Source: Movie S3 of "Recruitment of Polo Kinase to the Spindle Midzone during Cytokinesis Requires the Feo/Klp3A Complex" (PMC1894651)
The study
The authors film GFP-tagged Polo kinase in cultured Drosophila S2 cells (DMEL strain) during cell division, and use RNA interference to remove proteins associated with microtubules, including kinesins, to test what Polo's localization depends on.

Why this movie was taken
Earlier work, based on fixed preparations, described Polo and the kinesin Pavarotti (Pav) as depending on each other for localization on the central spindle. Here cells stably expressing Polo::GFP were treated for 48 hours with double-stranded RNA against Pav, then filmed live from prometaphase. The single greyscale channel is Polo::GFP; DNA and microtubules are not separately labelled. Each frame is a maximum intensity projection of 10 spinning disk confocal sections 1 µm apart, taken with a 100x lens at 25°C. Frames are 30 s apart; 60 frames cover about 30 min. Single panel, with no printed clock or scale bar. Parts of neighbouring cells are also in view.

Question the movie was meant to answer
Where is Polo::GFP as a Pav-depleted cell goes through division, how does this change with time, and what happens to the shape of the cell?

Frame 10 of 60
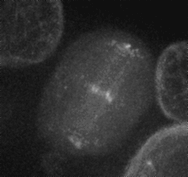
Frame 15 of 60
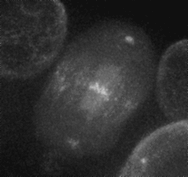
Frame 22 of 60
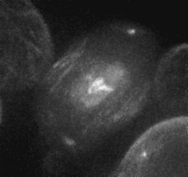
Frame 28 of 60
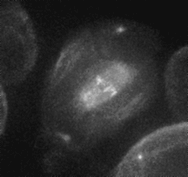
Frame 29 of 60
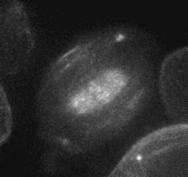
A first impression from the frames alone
Polo reaches the midzone on schedule after Pav RNAi, but the focus is transient. Seen: Polo goes from haze (frame 7) to a narrow equatorial band (frames 9-10), brightens to about frame 26, splits (27-28), flickers as spots and streaks, and has no distinct focus by frame 49. Background: fixed-cell work described Polo and Pav as mutually dependent. Inference: Pav may be needed to keep the Polo-binding overlaps together rather than to recruit Polo, so a fixed sample taken late could be scored as 'no Polo'. One cell, with unknown residual Pav.

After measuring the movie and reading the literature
Polo's midzone band forms, then spreads out
In the one filmed fly cell treated to remove the motor protein Pavarotti, the kinase Polo reached the middle of the dividing spindle on time, but its narrow band then spread along the spindle and was largely gone about 15 to 20 minutes later, whereas the two filmed untreated cells kept a compact focus for as long as they were filmed.

Polo kinase marks the overlap zone of the central spindle after chromosomes separate. Older fixed-cell work held that it needs the kinesin Pavarotti to get there. Movie S3 shows one Pav-depleted cell, and no other pav RNAi cell is available, so the fade described below is a count of one. Pav level, microtubules and Feo were not recorded in it, so its cause is untested.

What is seen. Chromatids part at about frame 3. The midzone barely exceeds its flanks at frame 7 (ratio 1.10) and is clearly banded at frames 9-10 (1.42, 1.59). Two of two untreated cells show a band at similar times, and two of two cells lacking Feo or Klp3A show none (0.98-1.16). Recruitment is therefore close to schedule.

The band then breaks up. Its tracked peak falls from 207 at frame 21 to 112 at frame 49, and its contrast with the flanks from about 1.6 to 1.03. The brightest patch, a measure that does not average across the spindle, falls from 161 to 67 above cytoplasm between frames 21 and 48; in Movie S2 it stays at 188-207 to 22.5 min, and in Movie S1 it is 163 at 15 min, against 110 here. Neighbouring cells dim only 12-19%, and centrosomes brighten. Total central signal still rises between frames 21 and 30 (122k to 153k) before declining, so Polo first spreads rather than leaves, although the masks include some side bundles.

What goes against a simple fade. Bright spots return briefly at frames 42-45, and a Polo bundle appears near the cortex from frame 51. Controls also spread Polo along the spindle, with flank ratios down to 1.26, but keep a compact focus. Brightness peaks near frames 18-22, not 26.

The most economical reading is that Pav is not needed to recruit Polo, and that without Pav and a furrow the midzone is not held compact, so the focus disperses as the central spindle collapses. A direct role of Pav on the overlaps cannot be told from the missing furrow.

The source paper makes nearly the same argument: normal recruitment in ten of ten cells, and fixed studies probably misled by lack of furrowing and early central spindle collapse. Figure 2 stops at 12 min with the band already broken. Similarly, in S2 cells lacking Pav's partner Tum, Feo forms a band that is less compact in telophase.

The observation is real but ordinary; what is left as new is a measured time course in one cell.

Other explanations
These can act together.
1. The fade is secondary to furrow failure, since an ingressing furrow normally compacts the midzone. For: no productive furrow here; the focus compacts with ingression in controls. Against: nothing here separates the two. About 50% as the main cause.
2. Normal second-phase spreading plus mitotic exit, no Pav effect. For: the control flank ratio falls from 2.6 to 1.26-1.5. Against: a compact focus stays to the end in both controls. About 10%.
3. Residual Pav supports the early band. For: not measured in this cell, and no Pav blot in the paper. Against: Fig. 3B fixed cell. About 10%.
4. Bleaching, defocus or rotation. For: 12-19% dimming of neighbours. Against: 58% loss of the focus, brightening centrosomes, sharp streaks late. Below 5%.

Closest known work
PMC1894651 (source, opened in full), nearest: same experiment; states timely recruitment, central spindle collapse and misleading fixed data. Left as new: only a measured time course of the loss of the Polo focus in one cell.
PMC4838857 (opened, passages): fixed S2 cells depleted of Tum/RacGAP, Pav's partner. Feo still forms a band in anaphase, less compact and organized in telophase; overlap microtubules become disorganized (38 of 38 cells). Same idea; differs in the subunit, in scoring Feo rather than Polo, and in being fixed.
PMC4557309 (opened, passages): in C. elegans, without SPD-1/CYK-4 contact the central spindle forms and then ruptures. Different organism, no Polo.
PMC2680336 (opened, passages): human Plk1 reaches the midzone through PRC1, MKLP2 and HsCYK-4; no Pav/MKLP1 depletion time course in the passages read.

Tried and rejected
The automatic tracker was rejected for early feo frames (it followed kinetochore and centrosome clusters, ratios near 2) and for main frames 52-53 (centrosome); a pole-to-pole profile replaced it for early frames. That profile reads 0.95 for the control at frame 57 because the spindle bends off the line, so it was not used late. A late ratio near 1 could have come from averaging across a wide spindle, so a patch measure was added: it confirms the fade but shows short-lived spots at frames 42-45. Bleaching, repeated frames and defocus were considered and rejected. Eight searches found no late Polo time course after Pav depletion; the original Pav papers did not come up and were not read.

